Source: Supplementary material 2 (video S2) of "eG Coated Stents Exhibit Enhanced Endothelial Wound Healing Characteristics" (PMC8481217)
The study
The authors line a tubular collagen hydrogel, a model of a coronary artery, with a monolayer of bovine aortic endothelial cells, scratch it with a wire hook, immediately deploy a cobalt-chromium stent, and film the cells under flow of culture medium (40 mL/min). They compare bare stents with stents carrying an electro-grafted layer of poly-butyl methacrylate about 200 nm thick (eG BuMA); neither carries drug.

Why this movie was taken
It is the example time-lapse for an eG BuMA stent. Single greyscale panel, apparently the TRITC fluorescence channel: endothelial cells labelled with CM-DiI are bright, areas without cells are dark. The stent carries no dye; struts are 80 µm thick. Epifluorescence, 4x objective, focal plane tangent to the lumen of the curved channel. One frame per 30 min; the printed clock runs from 0 to 52 h 30 min. Acquired at 1.66 µm per pixel, but the movie may be rescaled; no scale bar. Flow direction is not marked in the frames.

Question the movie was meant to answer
What happens to the endothelial cells and the wounded area over the two days after scratching and stent deployment?

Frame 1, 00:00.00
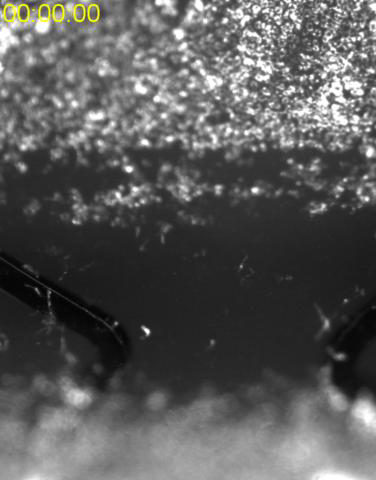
The system is an artificial artery wall: a collagen gel tube whose lumen carries a monolayer of bovine aortic endothelial cells, which adhere to the matrix through integrins and to one another through junctions. In an artery this lining limits clotting and leakage, so how quickly it regrows after stenting matters. Elsewhere, cells at a free edge lose contact inhibition, extend lamellipodia and crawl inward, drawing followers along, while flow biases their direction and division adds cells behind. The experiment asks whether these cells will close a scratch and cross 80 µm struts coated with eG BuMA.

At time zero the system is freshly injured and repair has not visibly begun. CM-DiI, carried in cell membranes, marks a crowded sheet on one bank with an abrupt edge. Beyond it the hook left a narrow bare strip, then a broken row of surviving cell islands, then a wide, nearly cell-free bed where the struts lie. The few thin, branched labelled objects there are probably stranded cells or torn membrane remnants. The opposite bank also carries label, but the curved wall takes it out of focus, so its cells and edge cannot be resolved. The struts appear essentially uncovered, although a few labelled fragments overlap them.

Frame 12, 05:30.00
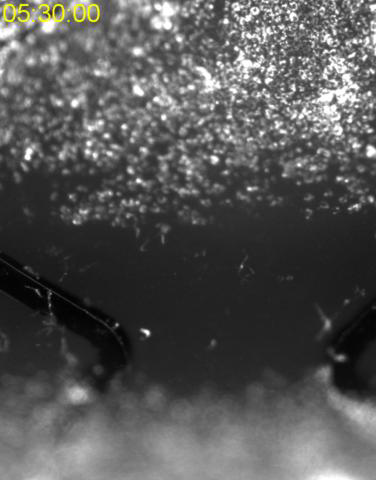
The endothelium has begun repair by migration, and the sheet is rejoining the surviving islands. During the first hour its edge barely moves. By about 3 h cells are entering the narrow strip, and by 4:30 they bridge much of its middle, though gaps remain toward both sides. The struts and stranded fragments hold their positions, so this is real cell movement.

Near the edge the packed cells loosen and dark spaces open between them, while the compact islands break into more separate cells. This favours crawling and spreading of existing cells over growth in number; division cannot be resolved here. Underneath, released contact inhibition is probably driving Rac-dependent lamellipodia and integrin turnover on the collagen.

The islands' outer margin has hardly advanced toward the struts, perhaps because these sparse cells lack followers. The branched objects in the bed have not moved or changed shape, which favours torn remnants over living, motile cells. The struts remain essentially uncovered.

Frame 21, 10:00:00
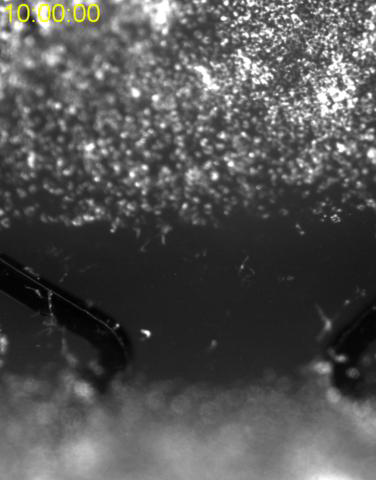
The endothelium has nearly finished absorbing the surviving islands, and most of the narrow strip between them and the sheet is now populated. Cells close its wide remaining gap on the left progressively, with scattered cells entering by 7 h and a continuous, though loose, population by 8 to 9 h. The right side lags and still has a sparse, dark pocket.

The cells behind the front become more widely spaced as the strip fills, so the sheet pays for coverage at least partly by dispersing existing cells. On the left and centre the outer margin has barely passed the original island line; between 8 and 9 h some cells there lie lengthwise along it. Perhaps they are filling space behind them first, or the scraped collagen beyond offers poorer adhesion. At the right front, however, a few speckled cells advance one to two cell widths from about 6 h and also shift sideways toward the centre. They are probably live and crawling, and they set out while the pocket behind them is still sparse.

The opposite bank is also active: rounded, blurred cells shift beside both struts, and from about 8 h one overlaps the right strut. Whether it adheres to the coating or lies at another depth is unclear.

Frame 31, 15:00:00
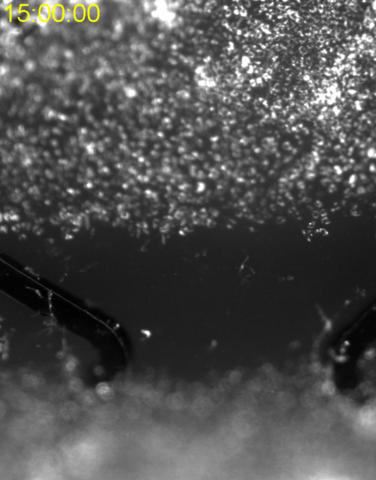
The endothelium has moved from rejoining the islands to invading the bed beyond them. On the left and centre its outer margin holds nearly still until about 12 h, then advances one to two cell widths, reaching the nearest stranded fragments. Behind it the sheet keeps flowing outward at roughly a third of a cell width per hour, so the margin now moves with the cells that have caught up with it. The right-hand pocket fills over the same hours, though the far right stays sparse. On the left and centre this order fits the idea that the front needed followers, but right-hand cells set out before the pocket behind them filled. Slow or uneven recovery of adhesion to the scraped collagen may therefore explain the delay better.

The speckled cells at the right front spread into ring-like groups that move outward together. They are probably live, spreading cells with CM-DiI in vesicles around an unlabelled nucleus.

Opposite, individual cells emerge from the blurred margin from about 12 h and begin to enter the bed. Others crowd beside the right strut and shift over the ends of both struts. This looks like early contact with the coating, but depth still prevents confirming attachment.

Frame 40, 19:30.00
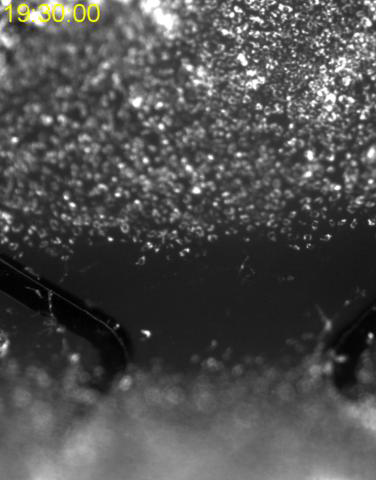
The endothelium is now crossing the scraped collagen as a broad, loose front, most clearly after about 17 h. On the left and centre its leading cells gain a few more cell widths, passing the nearest fixed fragments; at the far left they come close to the strut's upper edge, with no clear crossing yet. On the right, the ring-like group breaks into separate cells that spread sideways as well as outward, confirming they are motile.

Behind the front, cells far from the edge have joined the outward flow. Near the old wound edge the sheet moves about a third of a cell width per hour; several ranks deeper it has sped up to about half that, while the deepest cells in view hardly advance. Such a gradient stretches the packed right side of the sheet, where dark spaces widen. In other monolayers motion likewise starts at the free edge and spreads backward (PMC5990758), as leading cells pull on their followers. Wider spacing favours redistribution, although division cannot be excluded.

Opposite, more individual cells emerge between the struts. One rounded cell shifts across the end of the left strut within a few hours, and others rearrange beside the right strut. This suggests migration along or over the coating, but defocus leaves the contact unproven.

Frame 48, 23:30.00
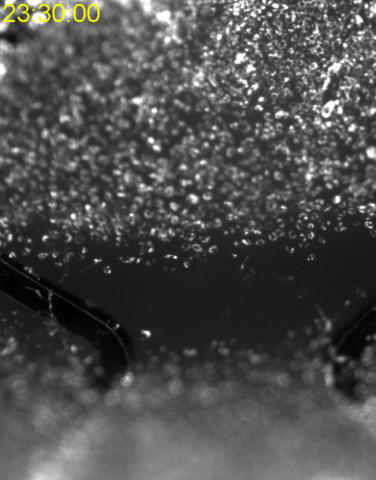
The endothelium keeps invading the scraped bed, now visibly from both banks. On the left and centre, the front's leading cells gain another cell width or two as separate scouts, with followers filling in behind; some lie close to the left strut's upper edge, but none clearly crosses it. The right side advances less evenly. Meanwhile the opposite margin resolves into a loose row of cells between the struts, edging into the bare collagen.

Deep in the packed sheet on the right, a narrow cell-free slit opens between about 22:00 and 23:00, bordered by a bright ridge and a large ring-shaped cell or cluster. Cells there probably parted and bunched under tension from neighbours moving outward, though local detachment is also possible. Either way, spreading now costs the sheet some local continuity.

The rounded cell at the left strut's end, earlier seen shifting, now stays nearly in place, consistent with adhesion, though defocus still prevents proof.

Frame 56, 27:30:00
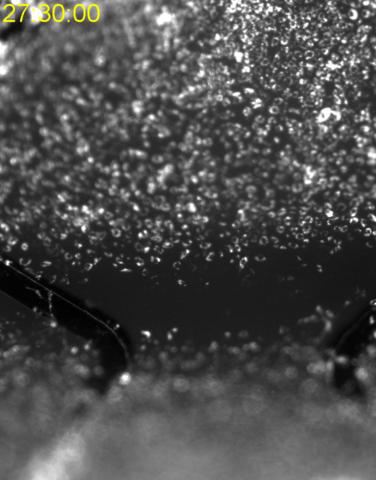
The endothelium keeps invading from both banks and is now reaching the struts. On the left and centre, scouts gain another one or two cell widths as followers thicken the margin, and cells now sit among the branched remnants there. At the far left, one bright cell appears on the strut's upper rim, the clearest contact yet from this bank, though it has not crossed. Opposite, cells move up beside the left strut's end and to its lower edge, while others rearrange over the right strut. The rounded cell at the left strut's end holds its place.

The slit deep in the right-hand sheet shortens and, by about 25:00 to 25:30, loses its bright ridge, but a small cell-free space persists there at 27:30. Its neighbours probably narrowed it by crawling or contraction without sealing it. The large ring-shaped cell or cluster beside it becomes a brighter, more compact clump and travels about one cell width toward the wound, at about the pace of the sheet just ahead of it. Nearby packed cells separate into distinct rings, still favouring dispersal.

The branched object beside the right strut changes shape from about 25:30, so not every such object is inert as I suggested; arriving cells may be pulling or overlapping it.

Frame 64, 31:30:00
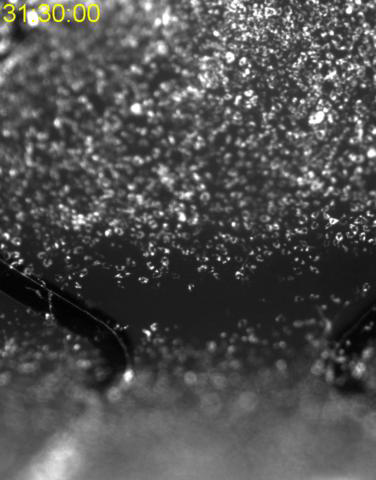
The endothelium is narrowing the bare bed from both sides, and its cells now touch the struts at more places. On the left and centre, the front gains about one cell width at most as followers fill in behind the scouts, and several cells gather along the left strut's upper rim without clearly crossing. The sheet behind it is slowing: most of it now flows at about half its earlier peak speed, while the leading cells and the opposite bank keep their pace. Cells farther back may have less tension to follow, or less room to stretch. At the left strut's lower edge, from about 29:30, a ring-like cell appears at the foot of the branched remnant and shifts slightly onto the strut, perhaps pulling on the remnant or using it as a foothold.

The rounded cell at that strut's end elongates, which fits spreading on the coating. Opposite, cells cover more of the right strut's dark end, and others fan out beyond its upper side, leading the invasion there. Defocus still leaves adhesion unproven.

Deep in the sheet, dark spaces shift as cells change neighbours, so the monolayer behaves as a loose, mobile population. The small space left by the slit is still open, and the clump beside it drifts outward with its neighbours. Spacing still gives no sign that division is restoring density.

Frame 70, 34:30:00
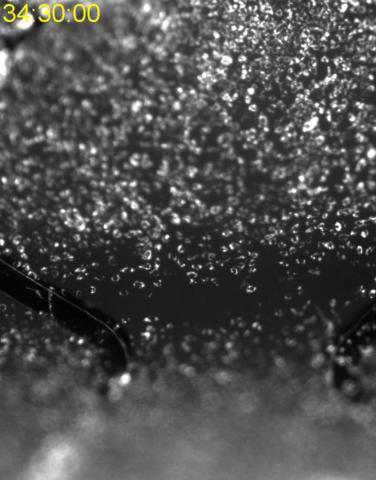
The endothelium's two banks make their first near contact. Right of centre, scouts from the main front and cells from the opposite bank come within one to two cell widths of each other by about 34:00 to 34:30, while a gap of several cell widths remains in the centre. The front there gains one to two cell widths, mainly through scattered scouts, and the opposite bank advances about as fast. The clustered cells at the right front spread apart and outward, evening the margin.

Contact with the struts looks exploratory. The ring-like cell at the branched remnant's foot leaves by about 32:00 while the remnant stays, so its foothold was brief. The cell at the left strut's end stretches until about 33:00, then becomes compact again by 34:00 to 34:30. This corrects my reading of steady spreading: it may be cycling between protrusion and retraction on weak adhesions, or overlapping its blurred neighbour. Over the right strut, cells rearrange and re-expose part of its edge, but label overlaps more of its visible part overall, now roughly a third.

Deep in the right-hand sheet, gaps shift and widen, and from about 33:30 cells line up in a short row beside one. Cells are probably pulling on neighbours through junctions as density falls. The clump now moves outward about twice as fast as the cells around it, so it is not simply carried.

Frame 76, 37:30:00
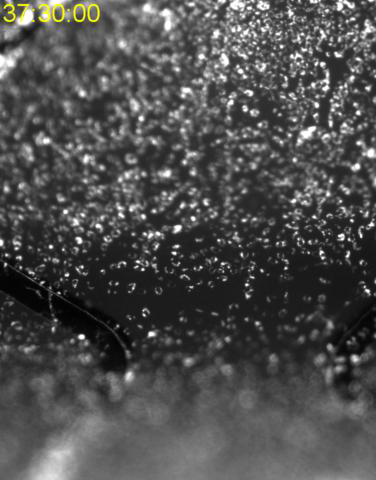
The endothelium has begun to bridge the bare bed, but it is tearing open again behind the front. Right of centre, scouts from the two banks lie among one another from about 36:00; in the centre they are still a few cell widths apart. The main front gains about one cell width, and a pair of cells above the left strut's end moves in from the opposite side.

Deep in the right-hand sheet, beside the clump, cells part from about 36:00. By 37:30 they leave a long, narrow opening, larger than the earlier slit and lined by closely packed cells. Junctions or matrix adhesions probably fail there under tension as neighbours disperse; local detachment, gel deformation or cells merely spread too thin to show label could also contribute. The clump itself moves more than one cell width toward the wound during these 3 h, clearly faster than the cells around it. It may be crawling, or the opening behind it may have released it to slide outward.

The cell at the left strut's end elongates along the rim again, supporting repeated shape changes over steady spreading. Cells still rearrange over the right strut, while most of the left strut remains uncovered.

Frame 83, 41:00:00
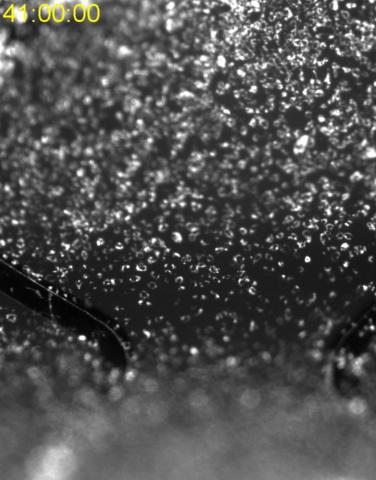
The endothelium has thinly bridged the bare bed at its centre and partly repaired the tear behind its front. Scouts from the main front and cells from the opposite bank, already mixed right of centre, now lie among one another in the centre too. Their labels are scattered rather than packed. Because CM-DiI now marks rings inside cells rather than their borders, whether thin cytoplasm joins them into a barrier cannot be judged. Sparse pockets remain above the left strut's end and toward the right.

Deep in the right-hand sheet, cells begin breaking up the long opening by about 38:30, leaving a rounder gap beside the clump that persists to 41:00. Crawling from its sides probably filled most of it, while outward pull keeps the remainder open. The clump stretches and turns upright from about 39:00 while still moving outward, consistent with neighbours pulling on it or with its own crawling. Other gaps nearby open and shift, so the sheet is still thinning.

The cell at the left strut's end is compact again, supporting cycles of protrusion and retraction. Cells still rearrange over the right strut, and most of the left strut remains uncovered.

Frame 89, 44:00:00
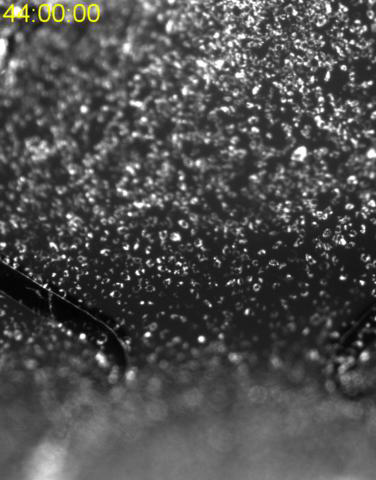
The endothelium is redistributing cells across its thin bridge and gaining ground on the struts, especially from the opposite bank. On the left and centre, cells move forward into the middle of the bed while the zone behind them loses some. The number of labelled cells in the bed, which doubled between 27:30 and 41:00, hardly rises now. The bridge stays loose, with sparse patches above the left strut's end and toward the right.

The struts change more. From about 42:30 a bright cell moves onto the left strut's lower side, and by 44:00 it and a ring-like neighbour overlap the formerly dark end. Labelled cells now overlap roughly a fifth of that strut's bend, against almost none at 31:30. Over the right strut, overlap rises from about a third to nearly half of its visible dark part. Crawling onto the coating is the likely cause, though defocus leaves attachment unproven.

Cells at the right front bunch tightly around 42:00, then loosen by 44:00. Deep in the sheet, the rounder gap breaks up by about 42:30 and another opens beside the clump by 43:00, so closing one gap probably shifts tension to neighbours. By 44:00 cell-free spaces there are larger in total than at 41:00. The clump shortens by 44:00, consistent with changing pull.

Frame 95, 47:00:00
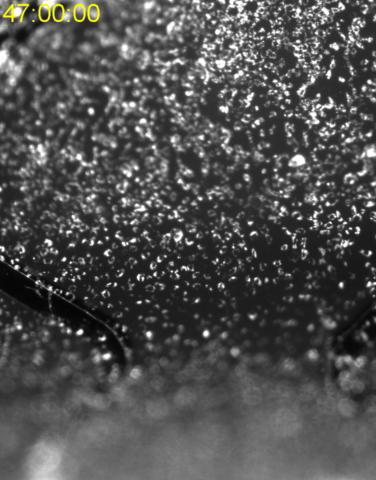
The endothelium is losing continuity behind the front while the bed ahead has stopped filling. Deep in the right-hand sheet, cells part progressively, most clearly from 45:30. By 47:00 they leave a broad opening there and another above the bright clump, with cells strung along the borders. The total cell-free space changes little over these hours, so smaller gaps are probably merging as cells regroup. Outward migration may be outpacing any replacement by division, so junctions give way under tension; local detachment could also contribute. The left-hand sheet shows no clear net loss. The clump turns to lie flatter while still moving outward faster than its neighbours.

Meanwhile the front on the left and centre gains about one cell width at most, and the number of labelled cells in the bed stays near its 41:00 level. The bridge stays loose, with a sparse pocket toward the right.

On the left strut, more cells collect along the upper rim near the remnant, and overlap of its bend edges up to about a quarter. The ring-like cell at its end is no longer distinct, and the bright cell shifts only slightly. Cells over the right strut bunch into rounded groups and re-expose dark patches. Overlap there falls only slightly, so individual positions change more than total coverage.

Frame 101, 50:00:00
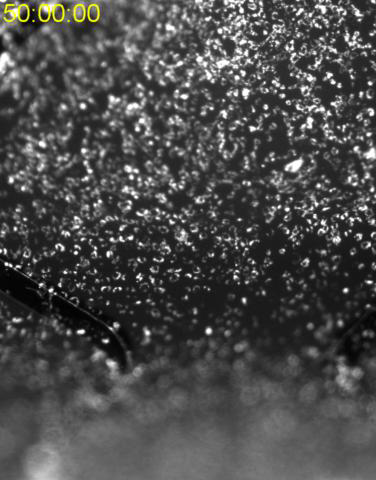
The endothelium repairs one large opening while others widen, so it gains no continuity overall. Deep in the right-hand sheet, the broad opening persists to about 48:30, then cells narrow it from its borders and by 50:00 populate most of it, leaving smaller gaps. Cells probably crawl in from the free edges, though division cannot be resolved. Around the clump, gaps still shift: one beside it is prominent at 49:00 and only partly filled by 50:00. Summed over this region, cell-free space is larger at 50:00 than at 47:00, and it also grows in the left-hand sheet. Thinning therefore continues even as single gaps reseal. The clump draws out obliquely, consistent with pull from its neighbours, and its outward travel slows.

The front barely advances, and the bridge remains loose, with sparse patches toward the right, perhaps because the sheet has few followers to spare.

At the left strut, ring-like cells sit along the upper rim, and a bright one appears nearer its end by 49:00; most of the strut remains uncovered. Opposite, cells gather into a compact cluster over the right strut's end. Overlap declines somewhat, with roughly two fifths of its visible part still overlain, so cells rearrange there without leaving it.

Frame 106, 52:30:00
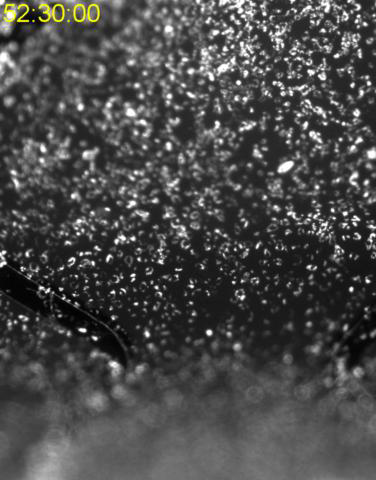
The endothelium ends the movie still remodelling: it has repopulated most of the wound thinly but shows no return to a packed layer. Deep in the right-hand sheet, cells part again around the clump, and by 52:30 linked gaps lie beside and above it. Cell-free spaces are now larger in total than at any time since the first hours' migration began, on both sides of the sheet. The clump becomes a smooth oval and moves mainly sideways, perhaps as its neighbours release their pull. Cells at the right front bunch tightly from about 51:00, as they did near 42:00, which probably draws in cells that could otherwise advance.

The main front gains about one cell width at most, and the bridge stays sparse toward the right; the number of labelled cells in the bed remains close to its 41:00 level. Small labelled cells or fragments gather along the left strut's upper rim toward its end, but about three quarters of its bend remains dark. Over the right strut, the compact cluster draws out into a column, and label still overlaps roughly two fifths of the visible part.

Overall, migration from both banks accounts for how cells enter the wound, and dispersal of the sheet supplies at least part of them; division was not resolved. The eG BuMA coating does not prevent cells approaching. Overlap with the struts grows and is largely kept, but attachment is not shown here.

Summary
Endothelial cells adhere to collagen and to one another; a free edge lets them crawl into open space, and followers then spread out to fill it. Here the CM-DiI-labelled sheet entered the narrow strip beside it from about 3 h and had absorbed most of the surviving islands by 10 h. On the left and centre its outer margin stalled until about 12 h, whereas cells at the right front advanced from about 6 h. The sheet then flowed outward at about a third of a cell width per hour, with motion spreading to deeper ranks, and most of it slowed to about half that after 27:30. The opposite bank entered the bed from about 12 h at a similar pace. Cells from both banks mixed right of centre by 36:00 and in the centre by about 40:00. Labelled cells in the bed then stopped increasing, while cell-free spaces behind the front grew to the end. The sheet's stretching and thinning show that redistribution contributes; division was not resolved. Overlap with the struts grew late. Late label sits in rings, probably in vesicles around nuclei, so dark spaces may hide thin cytoplasm, and DiI can also transfer between cells or mark dead ones (PMC10353338).

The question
The movie answers this partly. It clearly shows the wounded bed being repopulated by migration from both banks: nearly bare at 00:00, entered from both sides by about 15:00, bridged right of centre by 36:00 and in the centre by 41:00, and occupied by scattered cells at 52:30. The labelled population there levels off from about 41:00. It does not establish a confluent layer, because the label fails to outline cell borders. Labelled cells overlap almost none of the struts at first. By 52:30 they overlap about a quarter of the left strut's bend and two fifths of the right strut's visible part; defocus prevents proof of attachment. Elsewhere, endothelial cells under flow crossed a 100 µm ridge (PMC5157135), so strut height alone need not stop them. Without a bare-stent time-lapse I cannot judge the coating's effect. Six half-hour steps between 39:00 and 49:30 repeat an image, so timing there is uncertain by up to about an hour.

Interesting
1. The clump deep in the right-hand sheet travels about six cell widths toward the wound between 31:30 and 52:30, while the struts barely shift. Until 31:30 it keeps roughly the pace of cells around it; from then to about 46:00 it mostly outruns them, so simple carriage by the sheet is unlikely. Crawling or release from behind remain guesses; higher magnification with an actin label would separate them.

2. Both banks also drift along the channel, toward the left strut's side, from about 10 h for most of the migration, while the struts barely move. The shared direction fits guidance by flow, but flow direction is unmarked. The drift is clear, its cause a guess. Reversing or stopping the flow would test it.

3. Gaps repeatedly open and narrow behind the front from about 22:00, and their total grows after about 43:00. Tension may part cells faster than division replaces them, or cells may detach or merely spread thinly. I am confident of the label-free spaces, not of torn junctions. VE-cadherin imaging, EdU labelling and a ROCK inhibitor would test this; ROCK inhibition speeds endothelial coverage of stented vessels elsewhere (PMC5157135).

4. The early stall is local. Waiting for followers fits the left and centre, but right-hand cells left before the space behind them filled. Coating the bed with fibronectin, or varying cell density behind the front, would discriminate.

